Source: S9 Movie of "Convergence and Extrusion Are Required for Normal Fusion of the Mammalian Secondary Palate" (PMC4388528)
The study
The authors use confocal live imaging of cultured embryonic mouse palatal shelves, with drug treatments and mouse genetics, to examine how epithelial cells behave while the two shelves fuse, and test the role of actomyosin contractility.

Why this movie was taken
It is a drug-treatment movie, to be compared with untreated explants. An anterior palate explant, dissected at E14.5 just after the shelves adhered, was placed oral side down in medium with 50 µM blebbistatin, an inhibitor of non-muscle myosin II. Lifeact-mRFPruby, expressed in all cells, labels filamentous actin (shown in grey). Single panel, one spinning disk confocal plane about 20 µm deep from the oral surface (Z4). The medial epithelial seam (MES) is the epithelium shared between the two shelves; according to the caption, green arrowheads mark its lateral boundaries (none are visible in the first and last frames). Stated interval 15 min; printed clock 0:00:00 to 7:59:57 (h:min:s). Scale bar 20 µm.

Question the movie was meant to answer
With non-muscle myosin II inhibited, what happens over 8 h to the width and continuity of the MES and to the distribution of filamentous actin at this depth?

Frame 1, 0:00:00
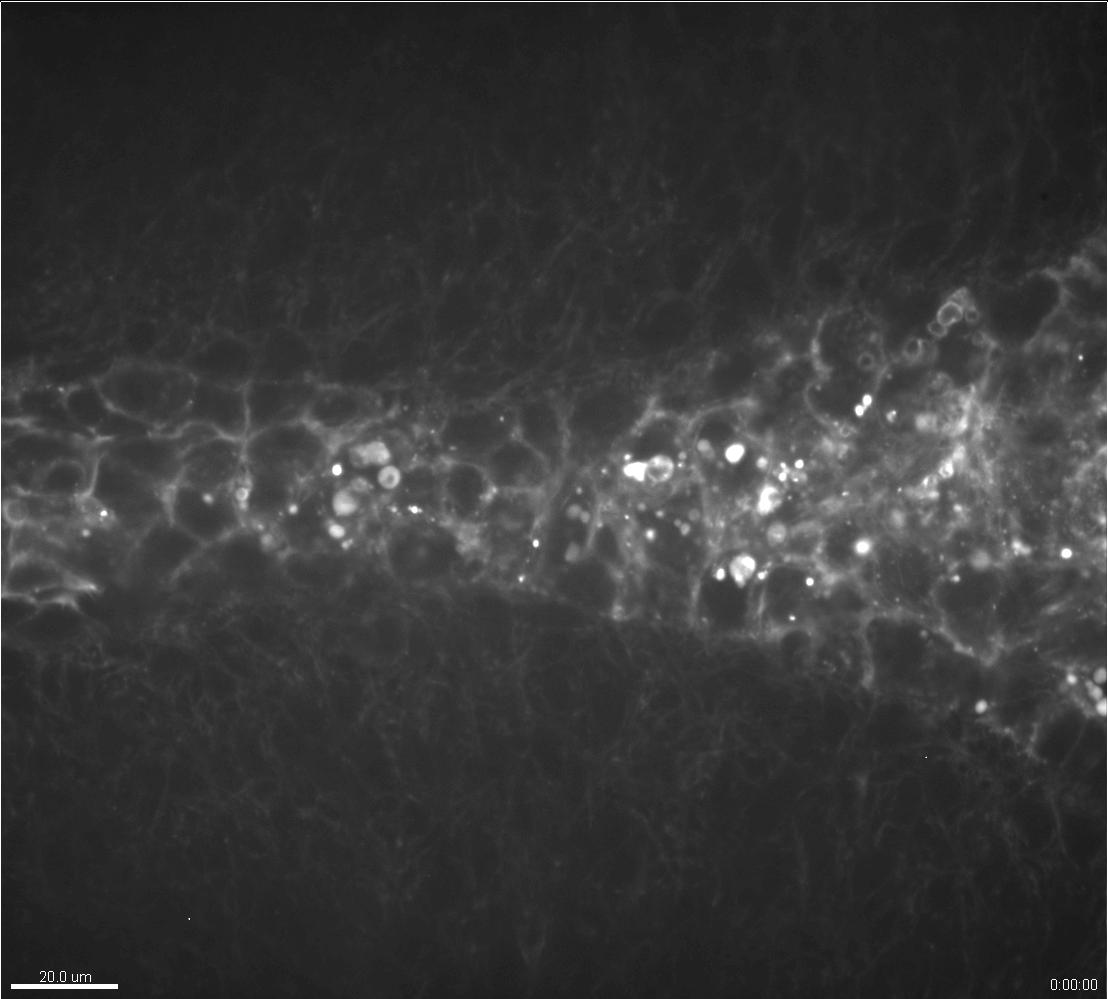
The medial epithelial seam (MES) joins the two palatal shelves as a continuous epithelial band, with mesenchyme on either side. For the palate to become confluent, this shared epithelium must be removed so that the mesenchyme can meet. Cell intercalation, migration, extrusion toward the surfaces and apoptosis have all been proposed to do this. Myosin II pulling on actin could power the shape changes and junction remodelling involved, so blebbistatin tests whether the seam can still narrow and break when that motor is inhibited and the actin itself remains.

Lifeact marks cortical actin around the seam cells, many roughly 10–15 µm across, and shows only faint, fine filaments in the mesenchyme. The seam is several cells wide, about 35–42 µm along the narrower stretch and about twice that at the broad end, and no mesenchymal gap crosses it. Outlines are clear in the narrow part; in the broad part, actin forms a hazier, partly fibrous meshwork. Small bright bodies and rings cluster mostly near the midline; they are probably apoptotic fragments, blebs or remnants of shed cells, which Lifeact alone cannot separate. The explant is already in the drug, so this frame is a starting point for comparison, not an untreated baseline.

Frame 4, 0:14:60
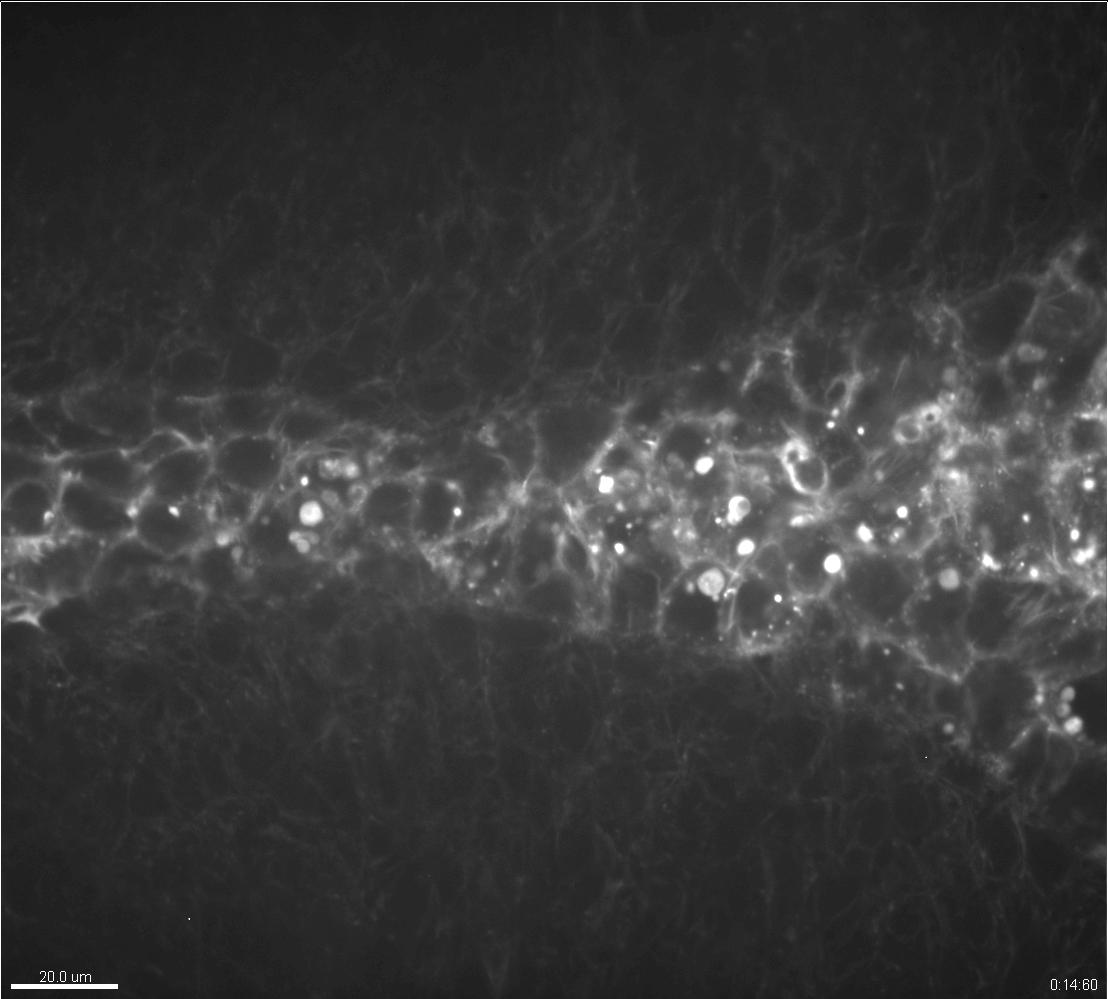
The seam stays a continuous, multilayered epithelium through the first 15 minutes, with no clear narrowing and no mesenchyme breaking through. Many cells and bright bodies keep their relative positions while moving a few micrometres together, which indicates that the explant is shifting as a whole rather than the epithelial cells migrating.

Actin remodelling continues locally with the drug present. Cortical outlines look crisper along the narrow stretch, and in the broad part a thick hooked, ring-like actin structure about 8 µm long now lies near the midline, while the small ring cluster near the upper seam edge is no longer recognisable there. The hook could be the cortex of a rounding or dying cell, or actin around an engulfed fragment. Because blebbistatin blocks myosin II rather than actin assembly, such turnover is compatible with reduced contractility. A small focus shift could also sharpen outlines or bring structures into this single plane, so these changes do not yet show increased cortical actin or cell extrusion.

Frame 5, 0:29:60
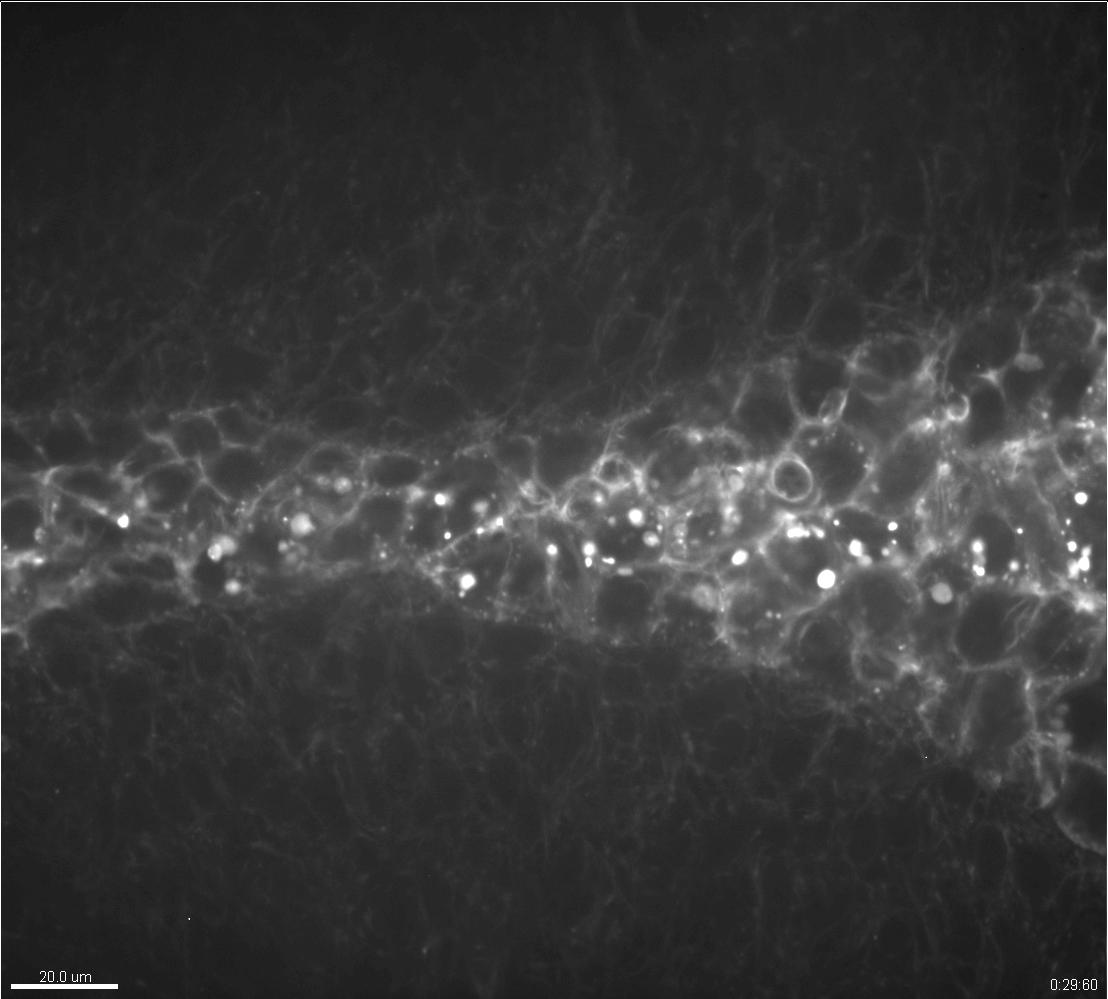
The seam is still intact half an hour into the recording, but it has begun to thin under blebbistatin. The narrow stretch now measures about 27–30 µm, compared with about 36 µm at the same stretch of tissue at the start, while the broad part has changed little. Part of the loss is a row of flank cells whose outlines are no longer seen; they may have rearranged inward or left this plane. No mesenchyme crosses the seam, though this is too early to credit blebbistatin with preventing breakage. Several bright bodies can be matched after a common shift of about 3 µm, again pointing to drift of the explant.

Actin changes most in the broad part, where cortical outlines of cells about 10–15 µm across now stand out from the hazy meshwork. The epithelial cells may be rebuilding their cortices with myosin II inhibited, but a small change in depth would also bring outlines into the plane. Near the midline, the hooked structure has probably become the closed, 8 µm actin ring now pressed against a larger cell. That fits a small rounded cell or fragment, perhaps being engulfed, more than a contracting multicellular rosette. Other bright bodies fade or are lost from this plane, which alone cannot establish clearance or extrusion.

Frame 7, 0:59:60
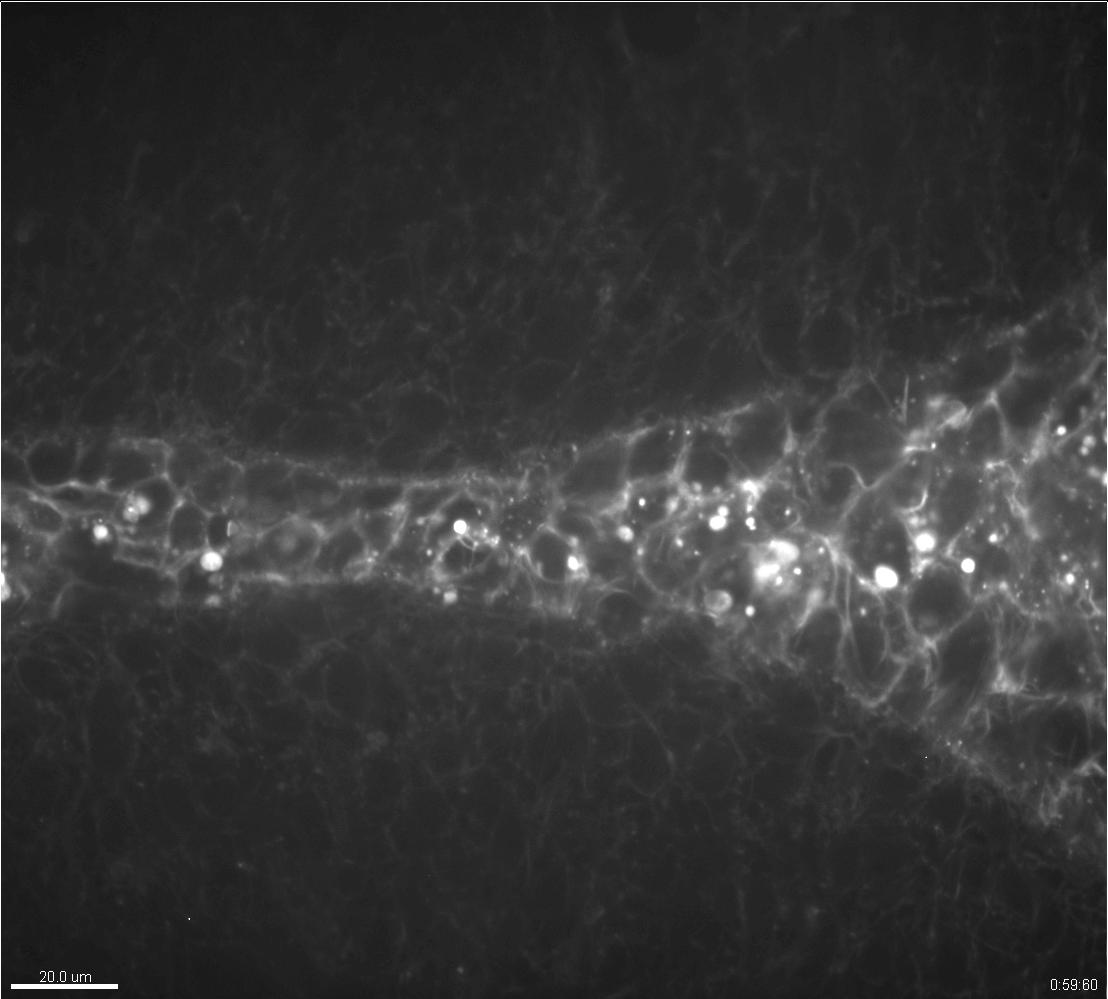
Myosin II inhibition has not frozen the seam. It remains a continuous, multilayered epithelium, but it keeps slimming: the narrow stretch is about 20–22 µm at its waist, compared with roughly 27 µm half an hour ago and about 36 µm at the start. The broad part now thins a little too, by roughly 10–15%, where the same tissue is followed. Cells may be rearranging through residual motor activity or actin-driven protrusion. The seam need not have the same width at every depth, so a rise of the explant through this plane could also contribute. No mesenchyme crosses the seam.

The broad part's actin now looks less hazy, with cell outlines more distinct. Along one flank, an elongated cell shows long, curved bundles that were already present 15 minutes ago, so they persist rather than flicker. Bundled actin can survive without myosin II pulling on it, so its presence does not prove tension. The 8 µm ring is no longer recognisable in this plane, and a bright, irregular clump lies nearby around the midline bodies. These probably are cell debris or dying cells, but clearance or engulfment cannot be established.

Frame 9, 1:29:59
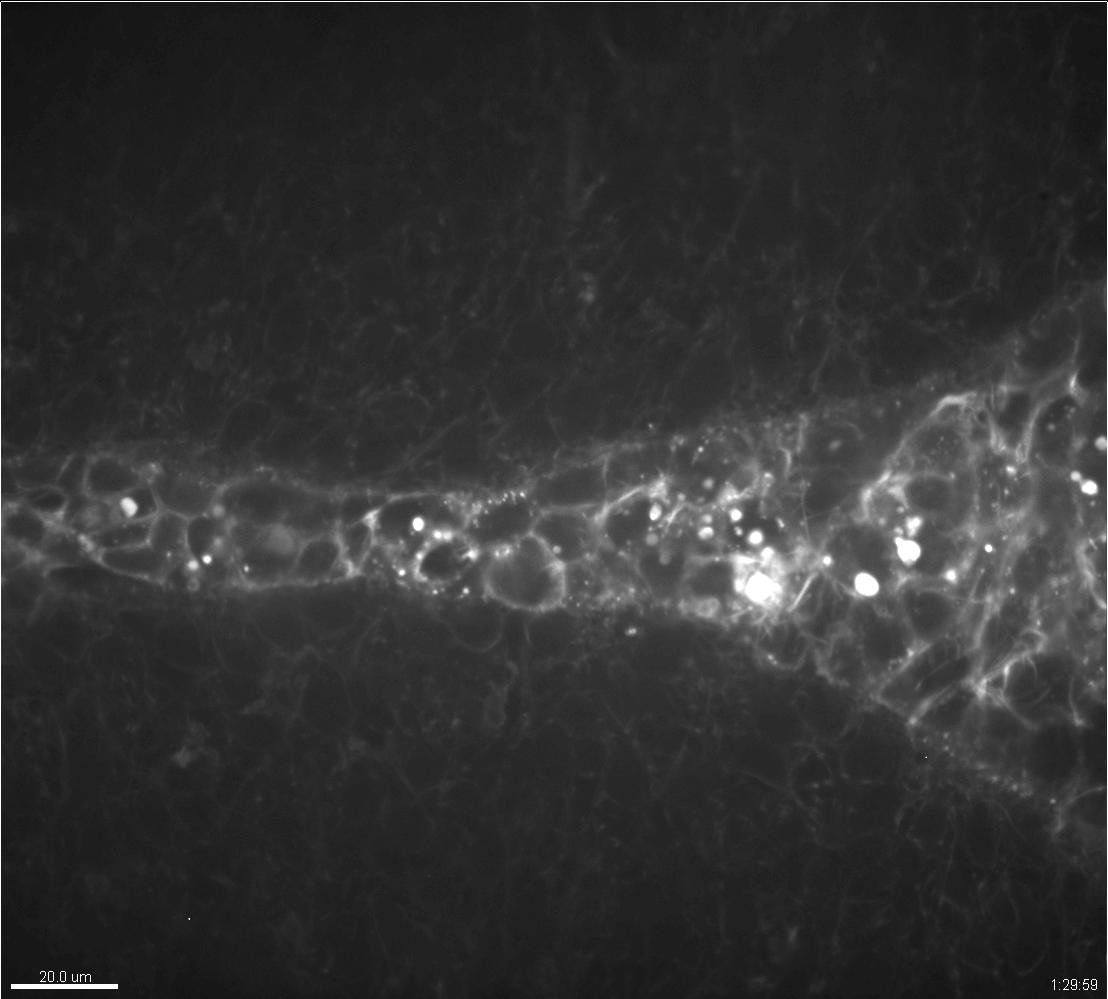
The seam holds together as a multilayered epithelium under myosin II inhibition, and its earlier slimming has not clearly continued: the waist is about 17–20 µm, within measuring error of half an hour ago. No mesenchyme crosses it.

Actin is being reorganised instead. In the broad part, a curved cable roughly 25 µm long appeared within 15 minutes along one flank and has lasted, while the elongated cell with curved bundles on the opposite flank is no longer recognisable and straighter bundles lie nearby. Crosslinkers or incompletely blocked myosin II could assemble such bundles, so they do not show that contractility has recovered.

The irregular midline clump resolved into bright bodies, then became one compact, brighter mass with a hazy halo, probably a dying cell condensing or debris being gathered by a neighbour. In the narrow stretch, a rounded cell about 15 µm across now has a clear cortex; it could be rounding up for division or extrusion, or have moved into this plane.

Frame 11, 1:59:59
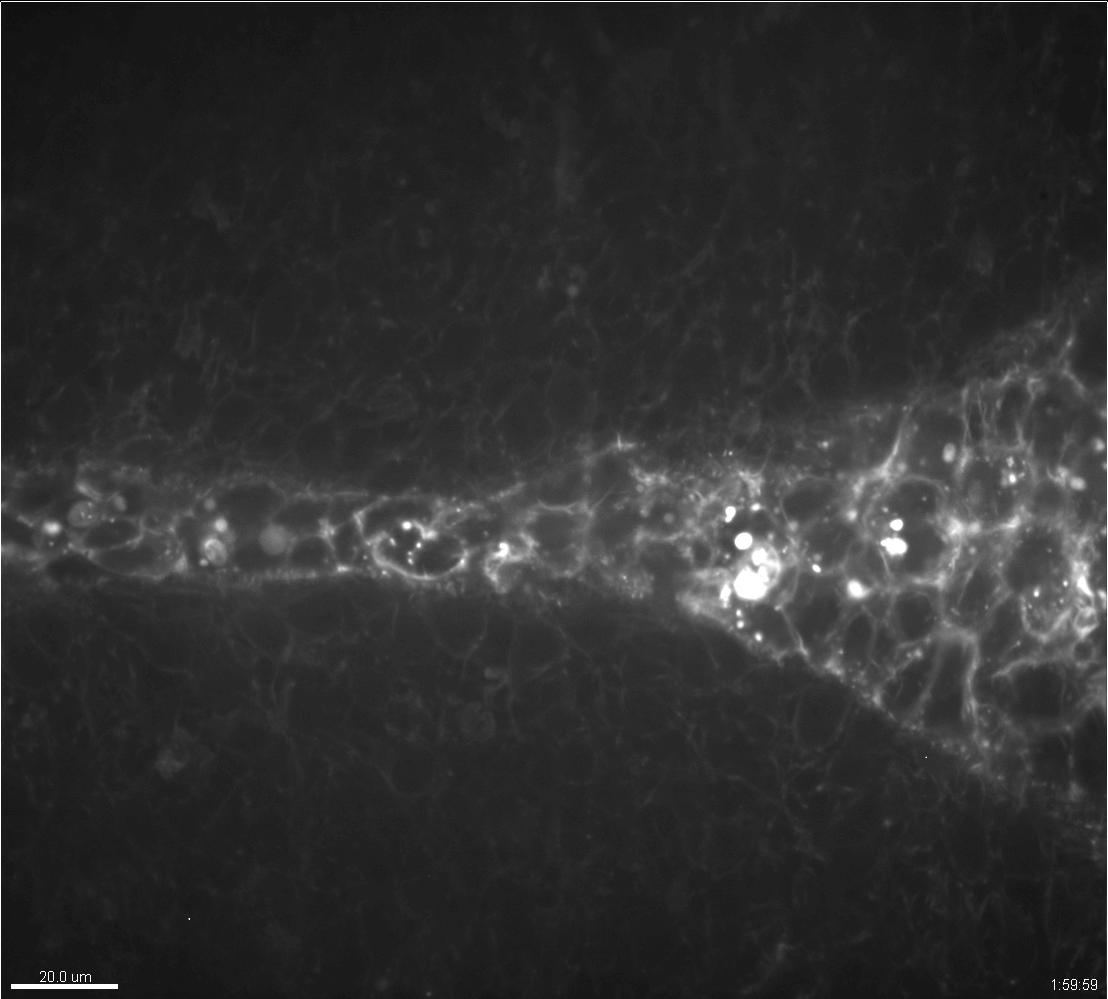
The seam remains a continuous epithelium under myosin II inhibition. Its waist is now about 15–17 µm, so any further slimming is slight, and no mesenchyme crosses it.

The broad part shifts from long actin bundles toward a network of cell outlines. The curved cable loses its continuous arc within 15 minutes, leaving a shorter, straighter strand, and the bundles on the opposite flank give way to cortices around cells. Actin is probably being disassembled and redistributed to the cortex, although a small depth change could contribute.

Two bright bodies near the midline now lie inside a clear cortical outline about 15 µm across, and another cell-sized actin ring in the narrow stretch encloses several small ones. Neighbours may have engulfed fragments, or these may be dying cells breaking up; one plane cannot decide. The rounded cell beside that ring has lost its outline without visibly dividing, and a crumpled actin patch lies nearby. It could have collapsed or left this plane, so extrusion remains unproven. The large bright mass persists, showing incomplete clearance.

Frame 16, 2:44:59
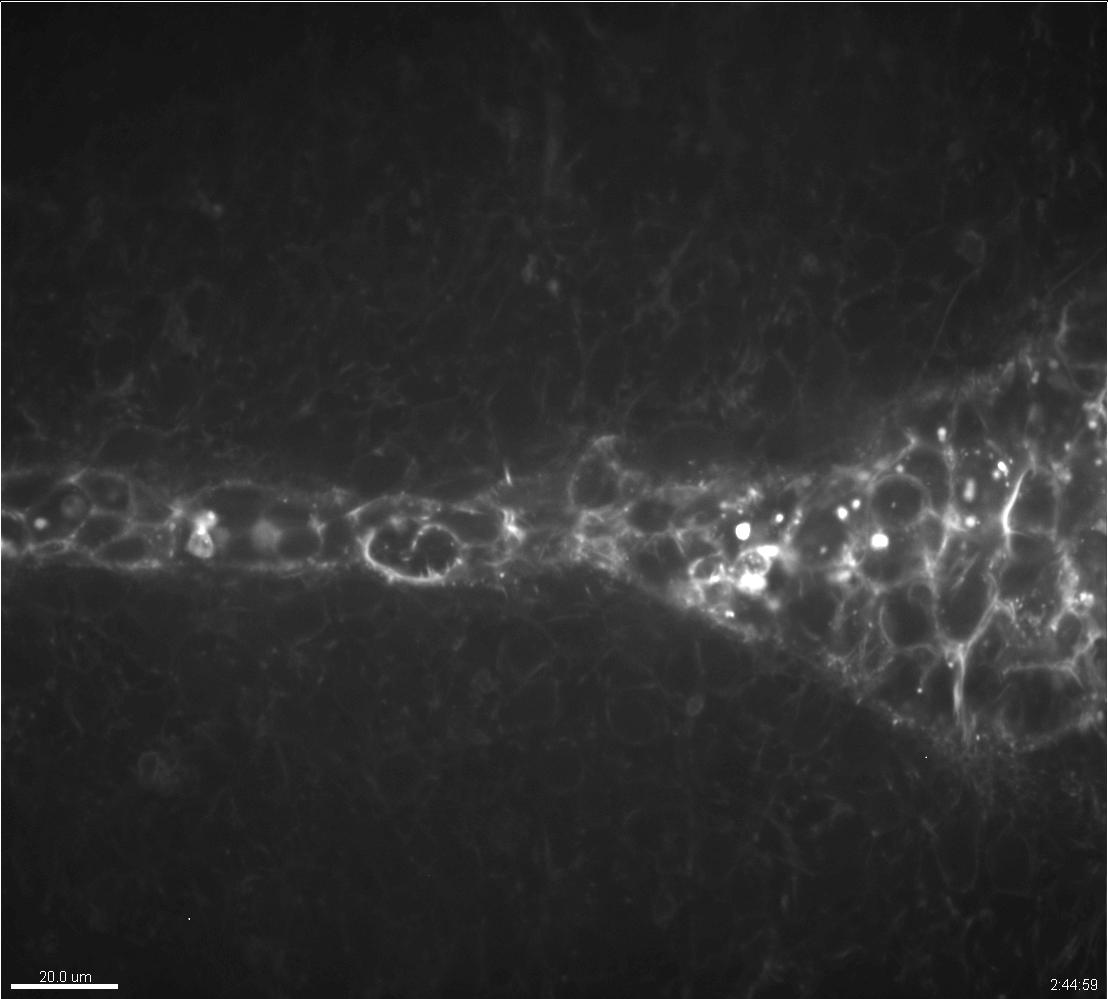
Myosin II inhibition still leaves the seam as an unbroken epithelium, while its cells keep remodelling actin and debris. The narrow stretch measures about 16–18 µm, so its thinning has nearly stopped over these 45 minutes, and no mesenchyme crosses it. The authors' boundary marks at 1:59:59, set slightly outside the tissue, are about 21–23 µm apart there. Their marks on the first image were 41–43 µm apart, so the narrow stretch has roughly halved in width with the motor inhibited.

The midline mass is compact until 2:14:59, then breaks into bright bodies and actin-rimmed rings. A dying cell may be fragmenting, or neighbours may be engulfing its remains; in macrophages, blebbistatin does not significantly reduce uptake, although it delays closure of the engulfing cup [PMC8585483]. In the narrow stretch, the cell-sized ring persists but loses most of its bright bodies and gains a curved inner actin border, perhaps one cell partly enclosing another or two overlapping cells.

In the broad part, cell outlines remain, and a straight strand nearly 20 µm long has strengthened along cell borders, so actin still bundles locally without demonstrating tension. A rounded outline, about 10 µm across, now bulges from one flank near the neck; its cell type is unclear.

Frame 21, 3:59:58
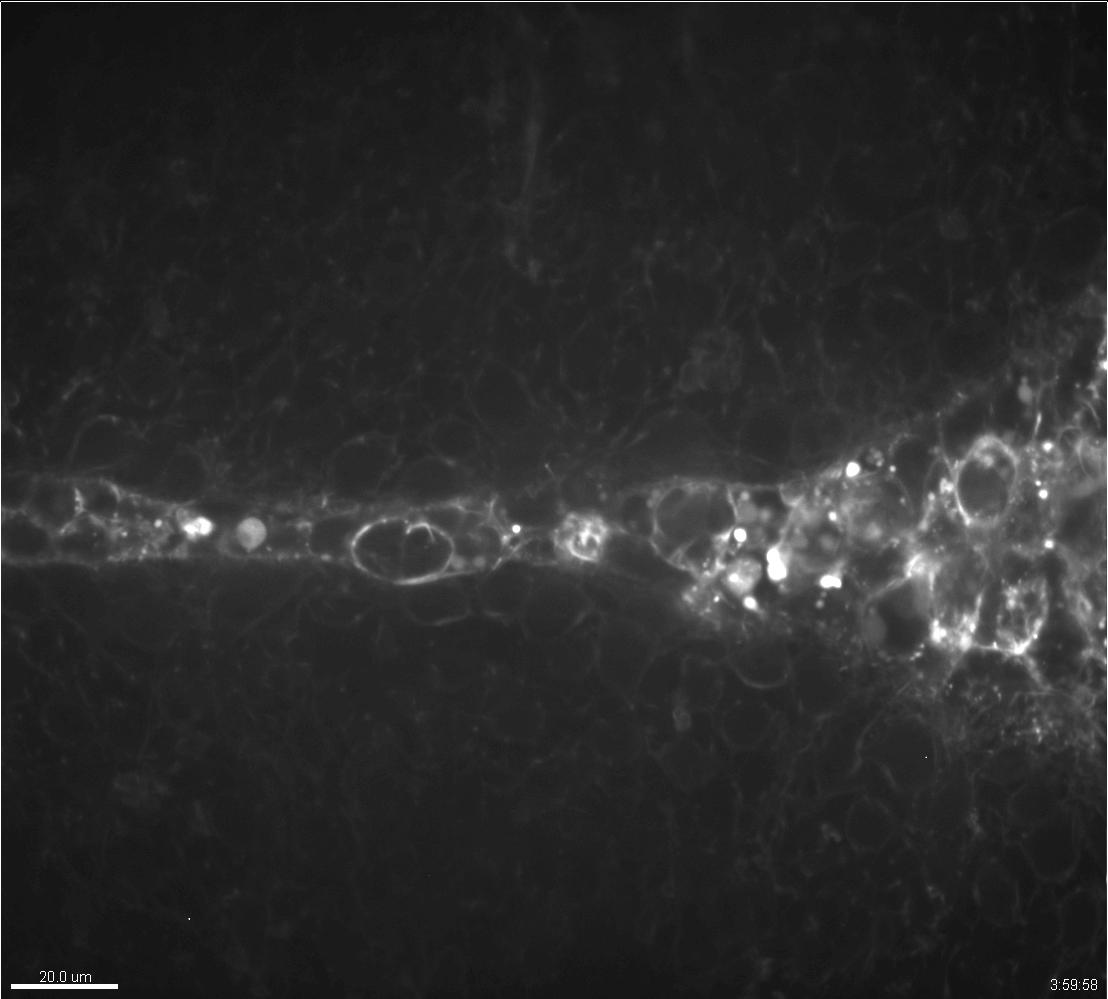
The seam keeps slimming under myosin II inhibition without breaking, and both parts now take part. Beside the oval actin ring the narrow stretch falls from about 16 to 11–13 µm, close to one or two cells across, while the far end remains about 16 µm. In the broad part, the dense epithelium on one flank retreats by about 10 µm and leaves puncta and fine fibres behind. Residual motor activity, cell loss or rearrangement could thin it.

The broad part rebuilds its actin most, mainly after 3:14:59. Its straight strands fade, and by 3:44:58 a thick-cortexed cell about 10 by 17 µm lies where one ran. Two neighbours then gain strong, patchy cortical actin, while outlines along the retreating flank give way to puncta. Cables are probably disassembling as cells round or die, but mesenchymal outlines beside the seam also become rounder and clearer, so a depth change probably contributes.

The oval ring persists. Its curved inner border shortens to a hook, and a thin, faint border now begins to cross the ring from the opposite contours, so it probably holds two cells pressed together. Near the neck, the bulging outline is lost and a compact, actin-rich body about 9 µm across appears, perhaps a dying cell. Midline debris remains.

